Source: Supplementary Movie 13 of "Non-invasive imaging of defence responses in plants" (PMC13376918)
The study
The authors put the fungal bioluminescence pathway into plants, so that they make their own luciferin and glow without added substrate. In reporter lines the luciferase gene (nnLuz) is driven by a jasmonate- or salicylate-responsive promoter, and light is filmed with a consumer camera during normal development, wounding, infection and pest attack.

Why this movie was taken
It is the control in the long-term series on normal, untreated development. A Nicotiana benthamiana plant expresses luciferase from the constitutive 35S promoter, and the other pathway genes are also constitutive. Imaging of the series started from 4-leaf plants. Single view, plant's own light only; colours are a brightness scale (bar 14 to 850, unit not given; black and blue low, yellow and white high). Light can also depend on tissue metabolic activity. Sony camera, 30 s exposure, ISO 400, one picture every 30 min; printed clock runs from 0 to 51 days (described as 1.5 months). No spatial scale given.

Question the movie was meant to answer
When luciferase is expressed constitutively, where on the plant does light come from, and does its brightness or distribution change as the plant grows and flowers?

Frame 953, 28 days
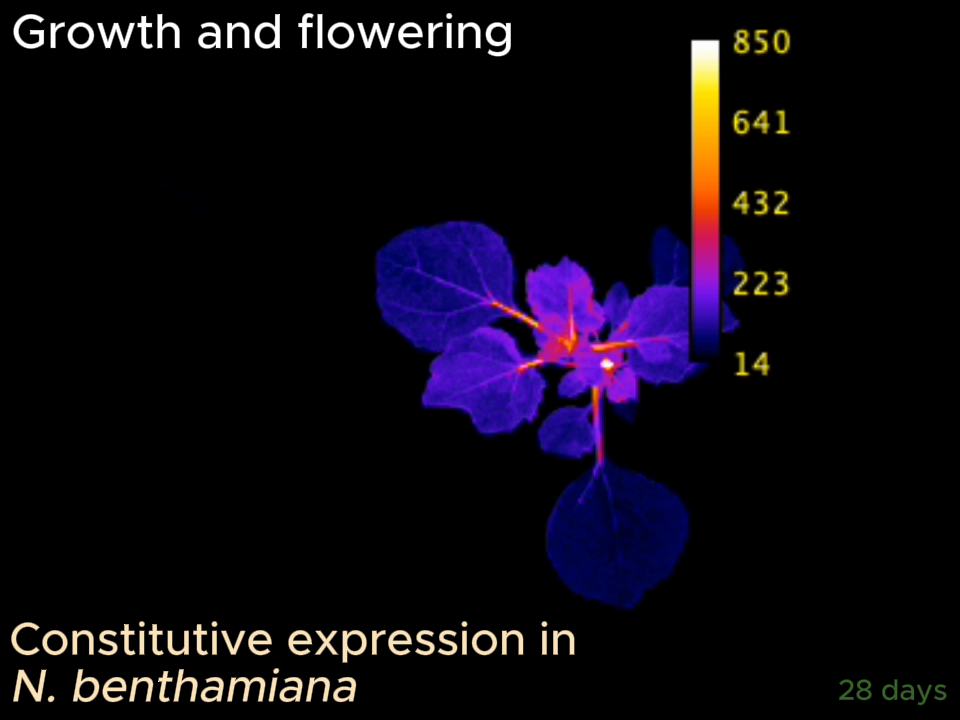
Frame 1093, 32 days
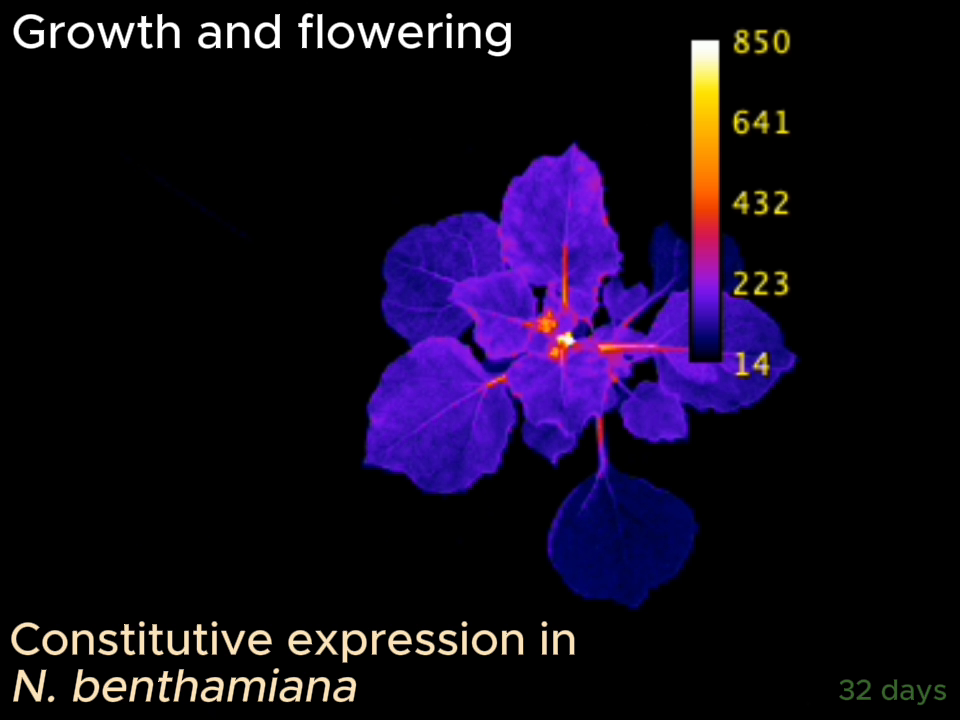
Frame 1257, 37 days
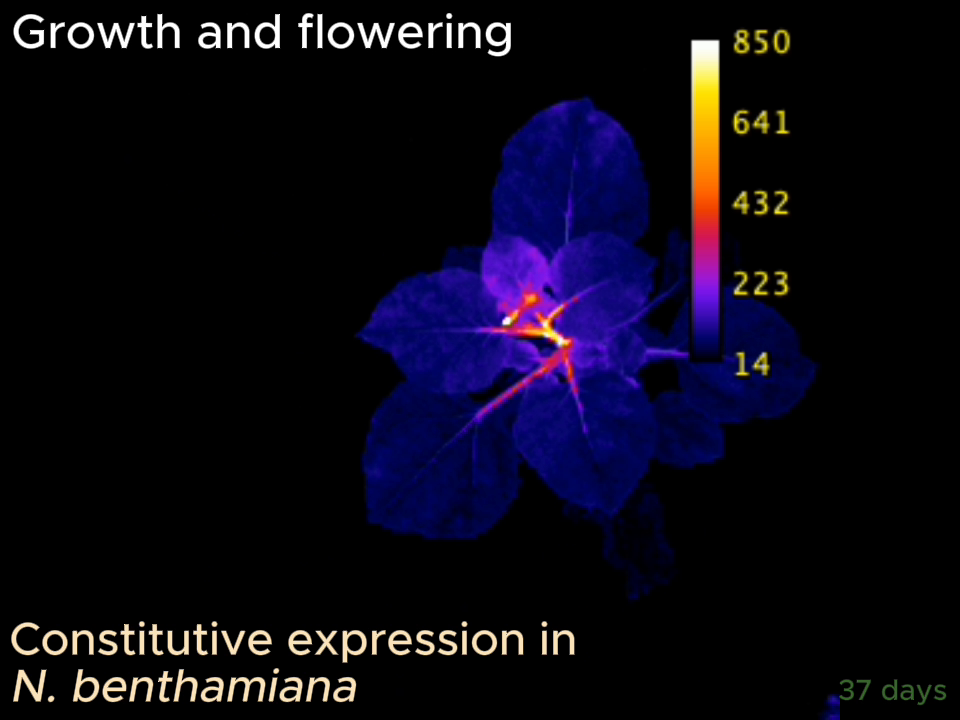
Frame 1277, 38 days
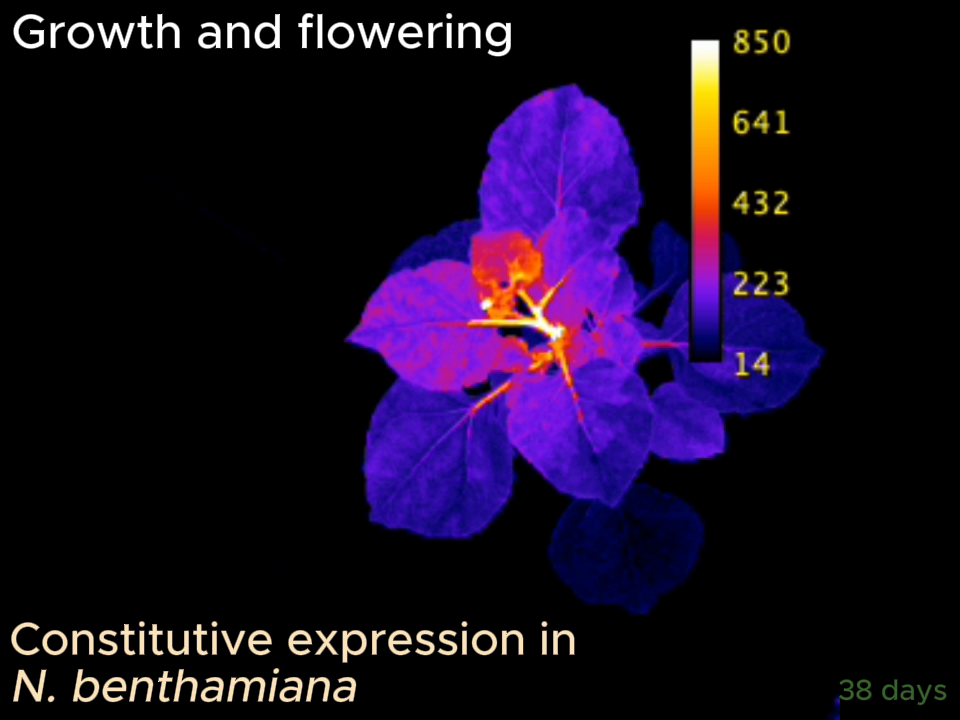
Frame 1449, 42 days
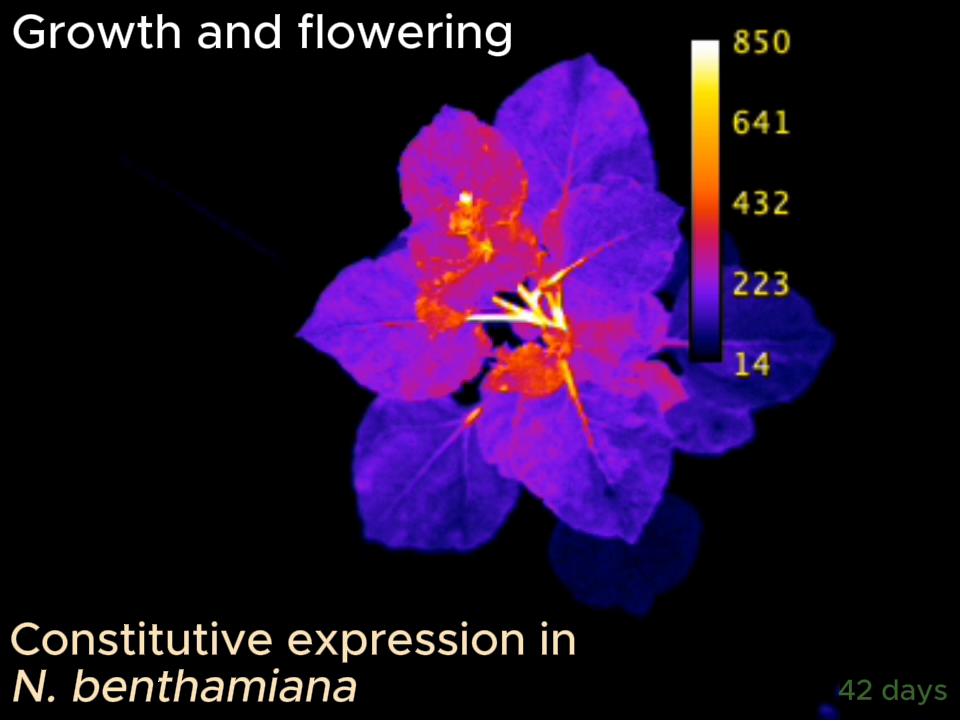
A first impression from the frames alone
Recovery on day 38 overshoots: a short burst well above pre-stress peaks, strongest in young leaves. Seen: within about eight hours the young leaf rises from about 180 to 400 and the neighbouring blade from about 70 to above 200. Earlier peaks were about 265 for that young leaf and about 145 for typical blades. By frame 1290 both are much dimmer again. Older blades gain far less. A plain return to normal would not exceed the earlier peaks. Inference: precursors or unused luciferase capacity may build up during stress and be spent when water and oxygen or energy supply return, or rehydration may trigger a phenylpropanoid pulse. Coincidence with the daily rise, or nutrients given with water, could contribute.

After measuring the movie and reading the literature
Wilted glowing plant recovers without clear overshoot
After more than a day of dimming that ended in a leaf collapsing, a glowing tobacco plant brightened within hours, on the schedule of its usual daily rise, to about the level expected without the dip; only one of five measured expanded leaves edged above its earlier peak, by about 5%.

The tests that would decide this finding cannot be run here: there is no watering record, no unwilted sister plant of the same line, only one collapse, and the recovery coincides with the daily rise. The report therefore describes one event in one plant.

The episode itself is real. Daily light peaks shrank from frame 1201. The lowest leaf then lost two thirds of its visible area by frame 1261 and regained it by 1273 (16,504, 5,321, 15,926 pixels). Light climbed meanwhile from 74 to 233 in the left blade and from about 155 to 324 in the young leaf, and fell again by frame 1289.

The overshoot mostly disappears when each leaf is compared with itself before the stress. One of five expanded blades passed its own day-34 peak, the left blade by 5%; the other four reached 0.61-0.99. The total, 19.2, is below six of seven growth fits, which predict 19.1-20.8. For the young leaf no sound baseline exists: two days before the collapse it was folded tissue at the apex, and one day before it the plant was already dim. Its day-38 value is 11% and about 25% above these, so overshoot there is undecided rather than excluded.

Two results stand against a plain return to normal. The gain from trough to peak, 2.56-fold, is the largest of 28 cycles (others 1.28-1.88), and the left blade's excess holds for both reference days. A deep trough is enough for the first, but does not exclude a small extra burst.

The peak falls at its usual hour: frames 1245, 1281, 1317. Bursts strong in young tissue also occur at frame 1457 and, less strongly, 885, without visible collapse, though feeding or watering then is unknown. The later one came as the salicylate plant also brightened, so a room change is possible. The young leaf's quick fall coincides with the daily fall and with its unfolding.

The best account, about 70% likely, is a return to trend after water shortage, carried by the daily rise. Shortage, watering and precursor limitation are inferred. Drought is already known to repress this pathway's light in tobacco (PMC10363767); rewatering was not found there. What remains as new is a single unplanned recovery trace. The paper does not mention or plot it; Supplementary Fig. 21 shows only stills, and Fig. 2 other experiments. Two relevant papers could not be opened. The use is practical: brightness of this 35S control varied severalfold with time of day and apparent water state.

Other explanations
1) True overshoot confined to young tissue. For: left blade 1.05-1.12; young leaf +11% to +25% over imperfect baselines; largest gain of 28 cycles. Against: plant total not above trend; 4 of 5 expanded blades not above their day-34 peak; a larger young-tissue burst at 1457 without collapse. Mechanism (stored precursor, spare luciferase, phenylpropanoid pulse) untested. 0.17.
2) Ordinary young-leaf daily burst or shared room change (light, temperature, feeding). For: bursts at 885 and 1457 without visible collapse; the SA movie rises near 1425-1457; normal phase. Against: deepest trough and leaf re-expansion happen together at 1261-1273, and companions do not jump. As sole cause 0.1; likely contributor.
3) Pose: compact or oblique leaf brighter per pixel. For: young leaf compact at 1277, flatter by 1289. Against: flat blades rise too, and the young leaf rises at similar outline from 1265 to 1277. As sole cause 0.02.
4) Exposure or display jump. Against: blades change by different factors; same colour bar; companions do not jump. 0.01.

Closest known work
PMC10363767 (opened), nearest: mild to severe drought represses fungal-pathway light in tobacco, with repressed precursor genes; lost photosynthesis or extended dark lowers caffeic acid and hispidin. Same: pathway, genus, dimming. Differs: no rewatering or recovery found by word search. Left as new: only the hours-scale return of light in one unplanned episode.
PMC7164954 (opened): pRAB18 and 35S pathway in drying and watered N. benthamiana leaves, transient; no rewatering seen. It found young leaves dimmer, unlike this movie.
PMC13167969 (opened): review stating that intensity varies with circadian rhythm and water status.
PMC10927554 (opened): searched words absent.
PMC10318540 (search abstract only): recovery of wheat photosynthesis strongest in mature leaves.
PMC7610436 and PMC11530770 could not be opened; prior reports there cannot be excluded.

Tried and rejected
Whole-plant overshoot: rejected in 6 of 7 fits, the seventh +0.1. Overshoot in all blades: rejected, 1 of 5. Shifted phase: rejected. Exposure jump: rejected.
My earlier claim of recovery in age order is withdrawn: the ranking shifts with the reference day, the oldest leaf was already declining, and there is one event. My earlier range of 1.29-1.68x for other days used 12 cycles; over 27 it is 1.28-1.88x. My earlier use of frame 1201 as the young leaf's baseline is weakened, because the leaf was folded then.
Right-hand blade lost to the colour-bar mask; companion lit area too noisy; first companion run gave no output, repeated in a check. Discs were hand-placed.

